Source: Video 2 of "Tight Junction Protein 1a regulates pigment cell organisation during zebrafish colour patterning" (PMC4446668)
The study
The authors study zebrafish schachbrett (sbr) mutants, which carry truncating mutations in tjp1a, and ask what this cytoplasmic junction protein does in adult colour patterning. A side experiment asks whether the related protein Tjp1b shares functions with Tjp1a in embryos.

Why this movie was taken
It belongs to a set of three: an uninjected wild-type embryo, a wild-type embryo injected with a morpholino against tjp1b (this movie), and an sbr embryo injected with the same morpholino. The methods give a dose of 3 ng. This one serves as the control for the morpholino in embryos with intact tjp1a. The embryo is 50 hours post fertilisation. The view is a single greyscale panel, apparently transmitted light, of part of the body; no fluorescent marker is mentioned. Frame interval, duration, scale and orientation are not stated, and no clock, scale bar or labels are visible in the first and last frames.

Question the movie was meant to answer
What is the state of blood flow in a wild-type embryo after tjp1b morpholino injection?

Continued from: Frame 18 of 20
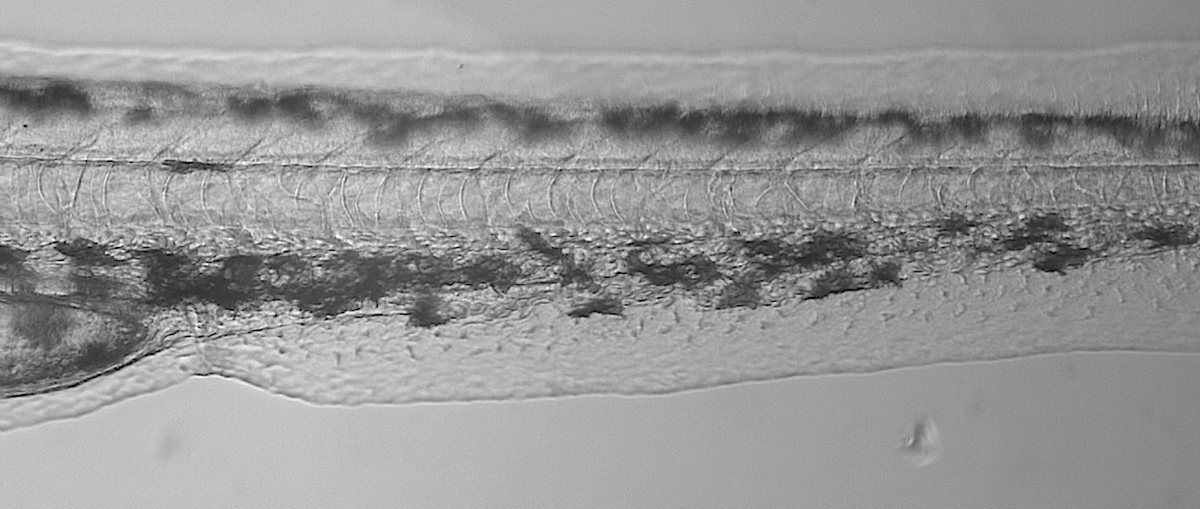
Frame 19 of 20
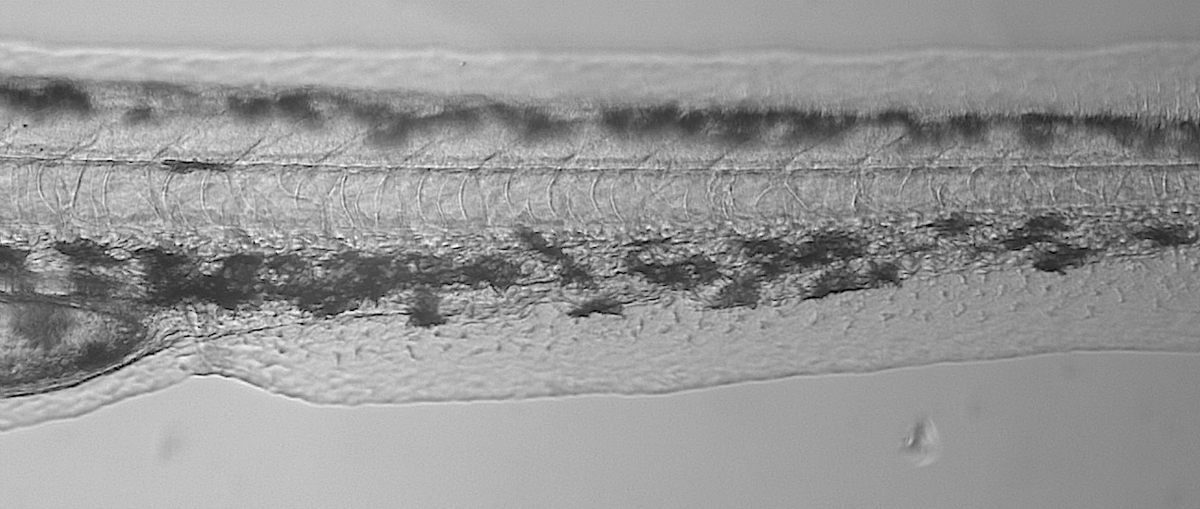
The arterial blood is gliding slowly forward between beats. Directly beneath the notochord, the red cells remain short, separate outlines, and their pattern has moved about one and a half cell lengths toward the tail, less than in the previous step, while the notochord cell borders and melanophores stay fixed. The cells are therefore still decelerating within one run-off, which fits elastic recoil of the aorta and leaves little room for an unseen beat.

The red cell in the arterial intersegmental vessel near the tail almost halts, advancing about a third of a cell length. A descending cell in a branch behind the yolk extension covers most of one cell length. Flow in the arterial branches thus falls close to zero between beats while the venous ones keep draining. Other work in zebrafish also finds strong pulsation in arterial intersegmental vessels and much weaker pulsation in venous ones (PMC6294260).

A ring-like cluster within one melanophore patch holds its place, as resident cells would, whereas rounded outlines beside a neighbouring melanophore have changed and may be passing blood cells. With tjp1a intact, this injected embryo shows no visible stalling of its circulation or pooling.

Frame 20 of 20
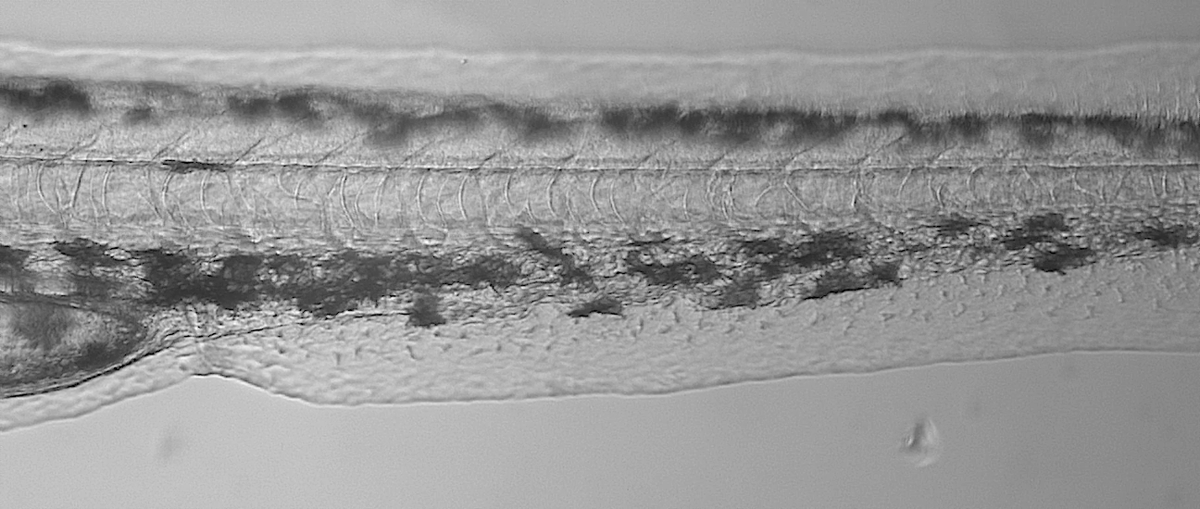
The heart has probably delivered a fifth pulse to the tail. Beneath the notochord, the short, separate red-cell outlines have given way to faint lengthwise streaks, while the notochord cell borders and melanophores stay sharp, so the arterial cells have again gone from slow to fast travel within one frame step. This comes about four frames after the fourth pulse, close to the earlier spacing, and favours a regular heartbeat.

The arterial intersegmental vessels answer the beat. The red cell near the tail that had almost halted moves dorsally by about one cell length, and another above the end of the yolk extension climbs by nearly two. The venous outlines along the ventral edge of the pigment rearrange again, with no surge that can be tied to the artery.

With tjp1a intact, the injected embryo keeps pulsatile arterial flow, perfused intersegmental vessels and venous return to the end, without visible pooling. If the knockdown worked, Tjp1a may be enough to cover for reduced Tjp1b; testing that needs the injected sbr embryo.

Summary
The heart, out of view toward the head, pushes blood down the dorsal aorta and caudal artery, and the vein returns it. In this 50-hour embryo the red cells under the notochord smear into faint lengthwise streaks at about frames 2, 7, 11, 16 and 20. Between these they regain short, then separate, crisp outlines. Matching the crisp patterns shows them moving toward the tail: about three cell lengths per frame early in run-off, falling to about one and a half at the slowest. In the vein just behind the yolk extension, cells move toward the head by about one and a half cell lengths per frame. Single red cells also cross the notochord in the intersegmental vessels, dorsally in some and ventrally in others. Notochord cell borders and melanophores stay sharp, so the blurring reflects blood speed. The pulse recurs about every 4.5 frames, and the smooth slowing between pulses makes missed beats unlikely. The frame interval is unstated, so no rate in beats per minute follows. The trunk and tail keep their form, without visible pooling.

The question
Blood flow is present, correctly directed and pulsatile in this wild-type embryo after tjp1b morpholino injection, and it continues to the end. The movie answers this clearly: arterial cells go from crisp to smeared between frames 1 and 2, 10 and 11, and 19 and 20; crisp cells shift tailward between frames 9 and 10; and red cells pass through several intersegmental vessels. The uninjected control movie shows the same circuit, with pulsatile aortic flow, headward venous flow and perfused intersegmental vessels. In the injected sbr movie I see no moving blood in any of these, and its legend reports no flow in 30 of 38 embryos, possibly from disrupted angiogenesis. That contrast supports overlapping functions of Tjp1a and Tjp1b in establishing circulation. Whether flow here is fully normal is answered only partly, because absolute speed, heart rate and the heart itself are not measured, this is one embryo, and knockdown is not shown.

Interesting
First, arterial cells speed up within one or two frames but take at least two to sharpen again. This could reflect quick ejection and elastic run-off in the aorta. I am fairly sure of the asymmetry, less so of its cause. High-speed imaging with red-cell tracking, alongside the heartbeat, would test it.

Second, a cell in one dorsally flowing intersegmental vessel moves more than two cell lengths between frames 11 and 12 but only half a length between 13 and 14, whereas ventrally flowing cells vary less. This fits arterial and venous branches; other work finds strong pulsation in the first and much weaker pulsation in the second (PMC6294260). One cell in a ventrally flowing vessel crawls and nearly stops late in the movie, perhaps because that lumen is narrow. I am fairly sure of the directions and unsure about the slow vessel. Arterial and venous endothelial reporters with labelled red cells would decide.

Third, some round clusters in the melanophore gaps keep their places while nearby outlines change. They may be resident cells of the caudal haematopoietic tissue, or blood cells lodged in the plexus. I am fairly sure they do not circulate over this movie, but unsure of their identity. Blood stem-cell, red-cell and endothelial reporters, followed for longer, would distinguish these.

